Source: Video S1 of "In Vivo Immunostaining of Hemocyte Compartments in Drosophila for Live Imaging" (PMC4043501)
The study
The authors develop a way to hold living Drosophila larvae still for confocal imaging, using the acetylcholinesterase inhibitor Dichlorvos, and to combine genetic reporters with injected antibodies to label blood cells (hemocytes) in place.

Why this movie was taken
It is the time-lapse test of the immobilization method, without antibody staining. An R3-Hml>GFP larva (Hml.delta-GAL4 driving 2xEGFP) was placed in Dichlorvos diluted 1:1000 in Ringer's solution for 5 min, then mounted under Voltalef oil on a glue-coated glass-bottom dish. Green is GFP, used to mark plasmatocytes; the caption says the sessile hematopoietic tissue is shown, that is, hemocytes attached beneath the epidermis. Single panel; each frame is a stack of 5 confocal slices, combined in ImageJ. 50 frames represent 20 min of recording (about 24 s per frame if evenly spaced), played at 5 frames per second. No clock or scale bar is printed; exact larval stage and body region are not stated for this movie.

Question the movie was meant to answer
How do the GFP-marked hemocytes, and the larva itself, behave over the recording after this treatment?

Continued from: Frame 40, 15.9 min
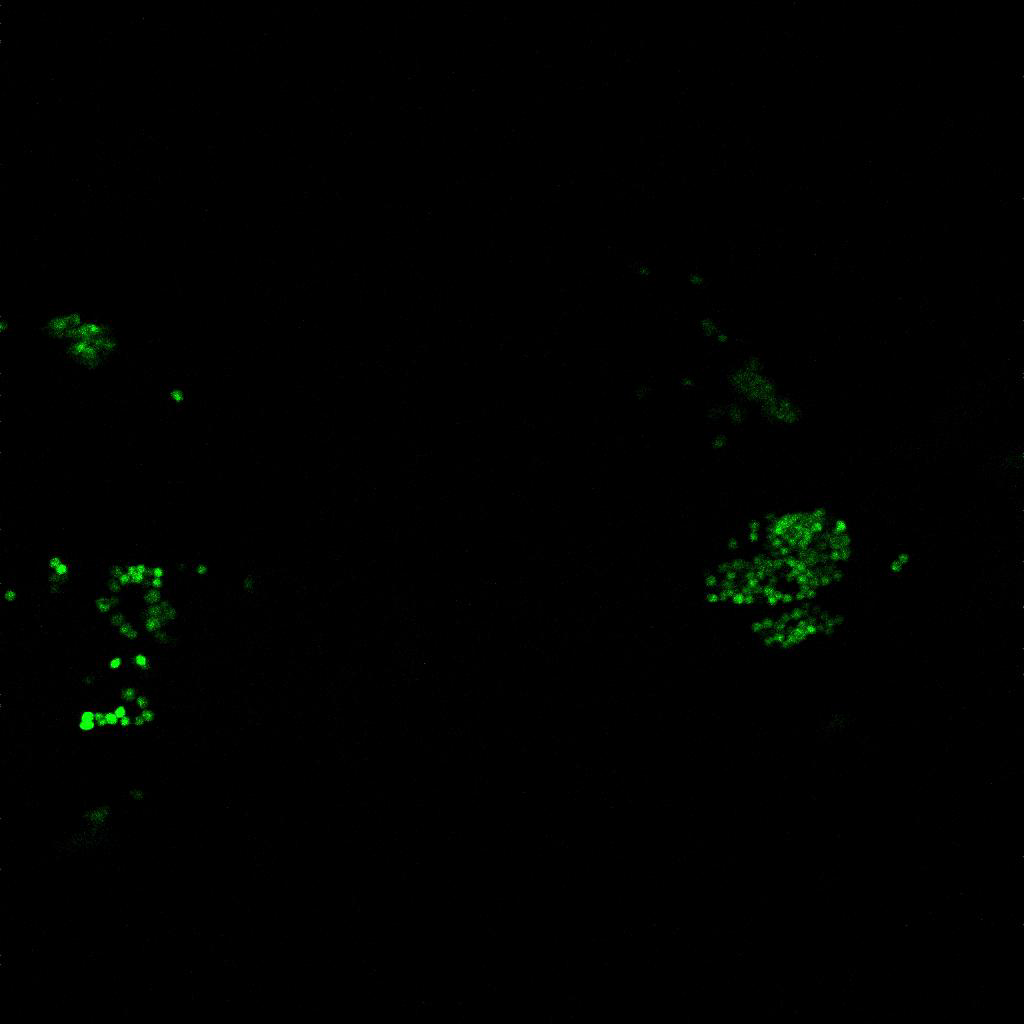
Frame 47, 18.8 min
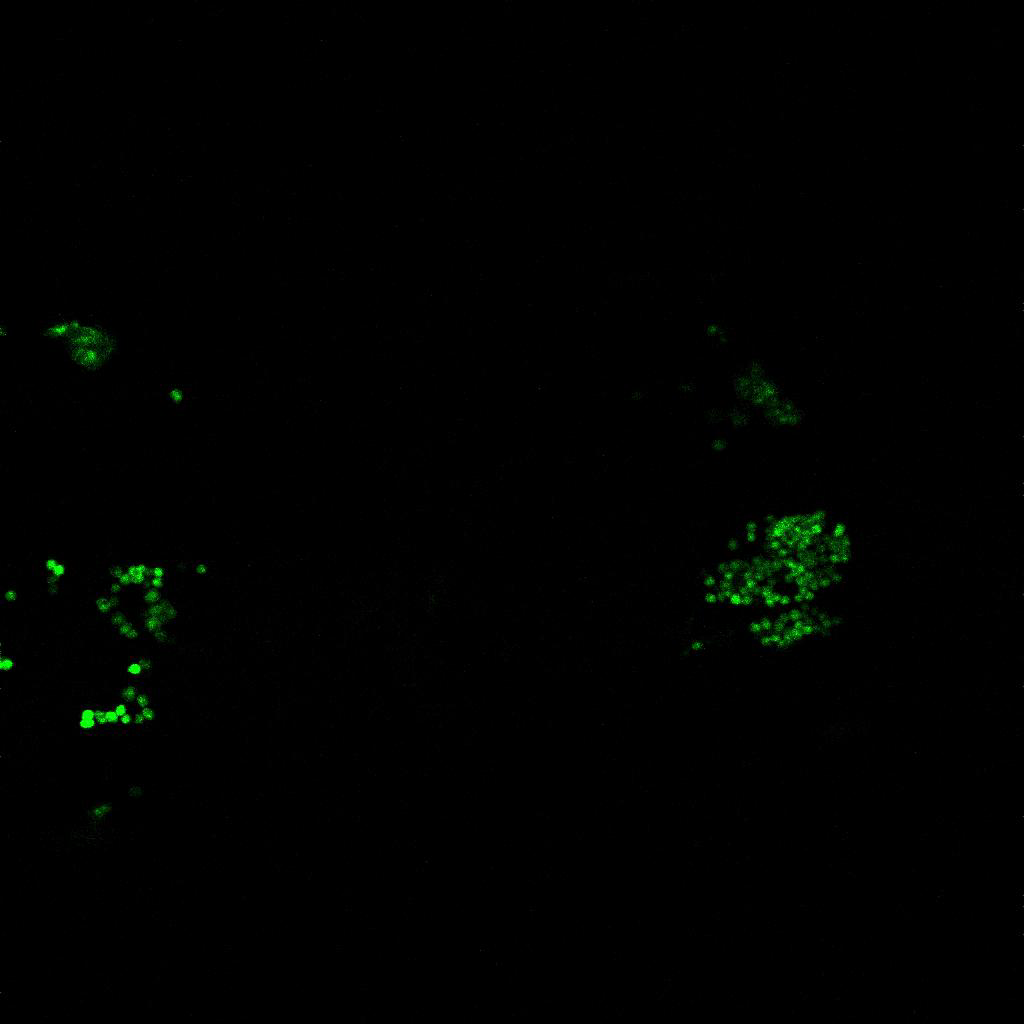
The animal has returned to a mostly quiet state in which adhesion holds the sessile plasmatocytes still and only a few loose cells pass by at a time. The dense patch keeps its neighbours, its gaps and its displaced position for almost 3 min, so the shift at 15.1 min looks like a lasting change in muscle tone or organ pressure.

One weaker movement breaks the quiet. At 17.1 min the two segmental groups draw together by about half a cell diameter, and the outer part of the lower flank cluster comes briefly into view. Both changes have largely reversed within about a minute. A small residual contraction or internal push would do this; it leaves the patch's arrangement intact.

The pair beyond the patch leaves by 16.3 min. A row of about three cells crosses between segments at 17.1, the same moment as the small movement, and two slanted streaks, probably cells moving during the scan, appear beyond the patch at 18.4, with two small cells on its other side. Each group is gone by the next view, so hemolymph is still moving, but no large batch returns.

Of the two bright cells above the fixed chain, one bright cell remains from 16.3 min with a dim companion, either because the two overlap or because one left. It then shifts less than a cell diameter, suggesting at least temporary attachment. The same segment's upper flank cluster gradually blurs, probably by moving out of focus.

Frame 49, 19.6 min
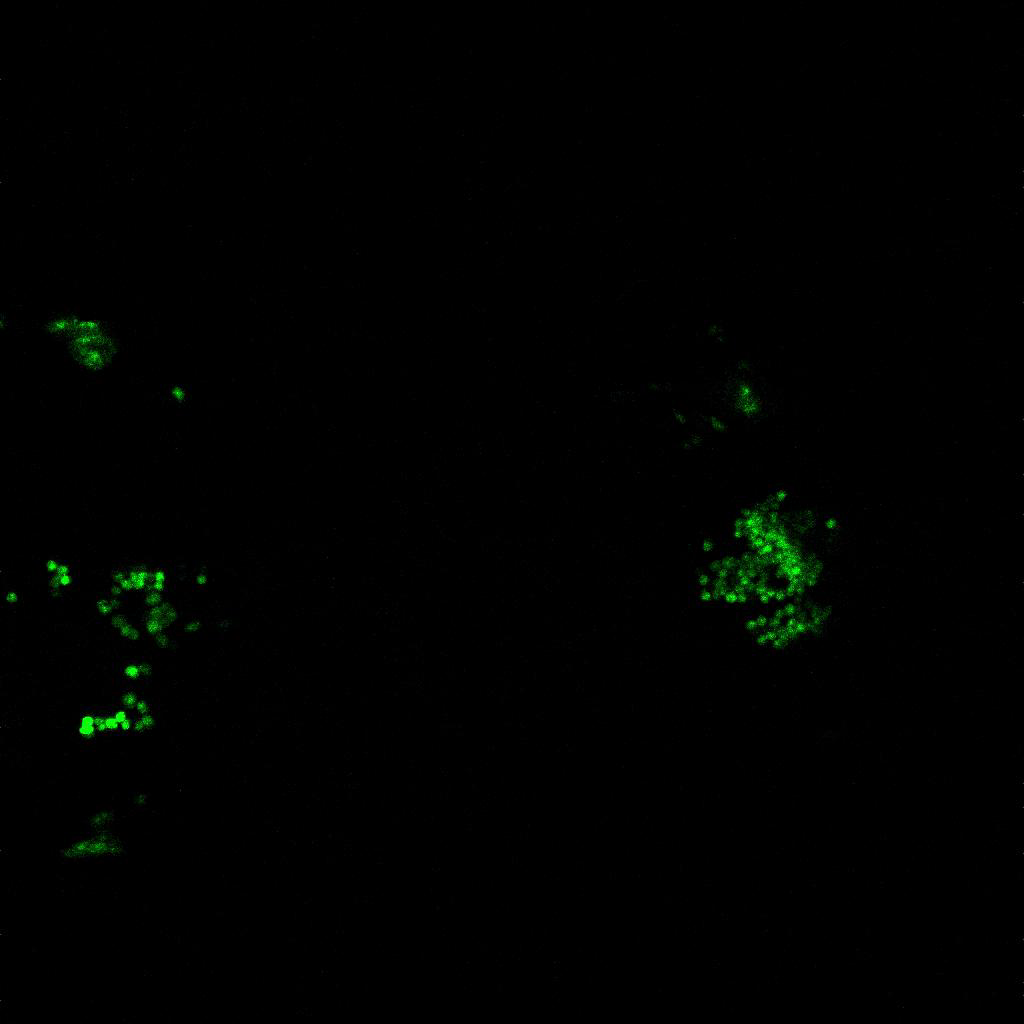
A second local tug, probably residual muscle activity or an organ pressing on the body wall, ends the quiet spell and bends the dense patch. Its plasmatocytes hardly move until 19.2 min. By 19.6 the upper part of the patch has crowded roughly two to three cell diameters toward the other segment and its far corner has dimmed, while the lower part shifts only about half a diameter and keeps its familiar gaps. Such uneven movement fits a buckled or tilted attachment surface better than drift or crawling, although visitors overlying the crowded band could add to it. The flank cells above also dim and reshape.

The other segment's ring and chain shift less than a cell diameter toward the lower flank, where a cluster comes into view. Paralysis therefore remains incomplete late in the recording, though most sessile cells stay attached. Loose cells still turn over: a bright one at the far edge is gone, and another joins the group beside the ring.

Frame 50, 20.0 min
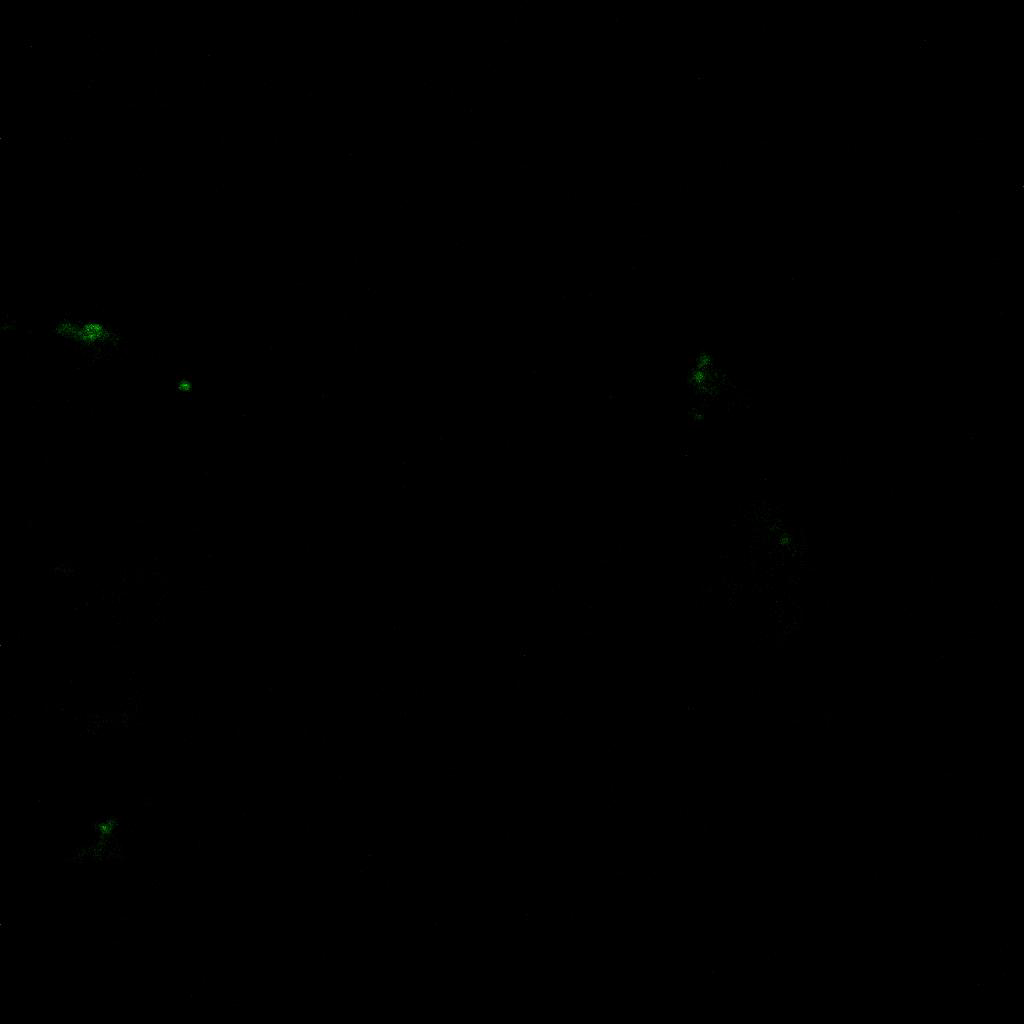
The sessile plasmatocytes have most likely stayed attached, and their near disappearance in this last view is best explained by an incomplete final stack. Death, detachment or loss of GFP would hardly empty both segmental groups within 24 s while flank cells kept their signal. The paper's companion recording of another immobilized larva ends the same way: nearly all cells vanish in its last frame while a few flank cells stay in place. Here and there the background noise also almost disappears, which a drop out of focus would not cause but missing slices would. The flanks curve to a different depth, so a partial stack could include them and miss the central patches. The other segment's flank clusters and isolated cell stay within about a cell diameter or two of their earlier positions.

The flank cluster above the dense patch appears about four cell diameters closer to the other segment, so the local tug may be continuing, although other cells at that depth could now be showing. This frame cannot show whether the patch recovered. Across the recording, immobilization was useful but incomplete: most resident cells stayed in place, while loose cells and internal fluid kept moving.

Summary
Larval plasmatocytes here behave as two populations: sessile cells held beneath the epidermis by adhesion, and loose cells moved by the body's interior. Through 9.0 min, both segmental groups draw slightly together and the dense patch keeps its neighbours and gaps, while small bright clumps beside them swing, open and refold, probably in moving hemolymph. A few settled cells do shift: two in the sparser group draw together by 9.0 min, and a trio beside the dense patch folds at 6.5. From 10.6 to 12.2 min, batches of dozens of loose plasmatocytes appear beside the dense patch, slide across it and leave, and the clump next to it goes too. The surge begins as the lower flank tilts into view. It is gone by 12.7 min; a smaller wave crosses at 13.1 and is mostly gone by 13.5. At 15.1 min a local pull displaces the dense patch while the other segment's chain barely moves. The flank above partly recoils, but the patch holds its new position until about 19.2 min, apart from a small, mostly reversed movement at 17.1. A second tug buckles its upper part at 19.6 min. At 20.0 min both central groups nearly vanish while flank cells remain, almost certainly an incomplete last stack, since the companion recording ends the same way.

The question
The movie answers this partly. After Dichlorvos, most sessile plasmatocytes stay attached among the same neighbours for over 19 min, as comparing 0.0, 9.0 and 12.2 min shows. Loose cells move mostly by passive transport; slow approach of single settled cells, as at 6.9–9.0 min, could be crawling. The larva is largely but not completely still, with body-wall movements at 6.5, 10.6, 15.1, 17.1 and 19.6 min. The surge is not an inevitable result of immobilization: the companion larva, also injected with antibody, shows no comparable passing cells and almost no movement over 20 min. These are two animals, however, and neither is untreated. The drug could also affect the blood cells: larval sensory neurons are cholinergic, and an acetylcholine-receptor agonist draws hemocytes to the sessile sites within 15 min (PMC5537569). The movie therefore cannot show how much stillness the drug caused, whether the animal survived or whether hemocyte adhesion was normal.

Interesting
First, dozens of loose plasmatocytes touch the patch at 11.4–12.2 min, yet few, if any, remain. In other work, dislodged resident hemocytes need 30–45 min to re-adhere (PMC5537569), and attachment requires the receptor Eater (PMC4359741), so contacts of under a minute may simply be too short. I am fairly sure few stayed, but unsure why. Photoconverting circulating cells and tracking them for an hour, with and without Eater, would test this.

Second, internal flow seems tied to residual body movement: the surge starts with a flank tilt at 10.6 min, and loose cells in separate segments move together at 4.9 and 8.6 min but in opposite directions at 12.2. Sloshing hemolymph driven by muscle, gut or heart could explain this. Confidence is moderate for internal motion, low for its source. Injected beads imaged with gut, heart and muscle reporters would help.

Third, the brightest GFP cells include both loose clumps and the end of a fixed chain, so brightness alone does not predict mobility. They could differ in driver activity, maturity or size, or simply overlap. Confidence is low; three-dimensional imaging with a second plasmatocyte marker would separate these.

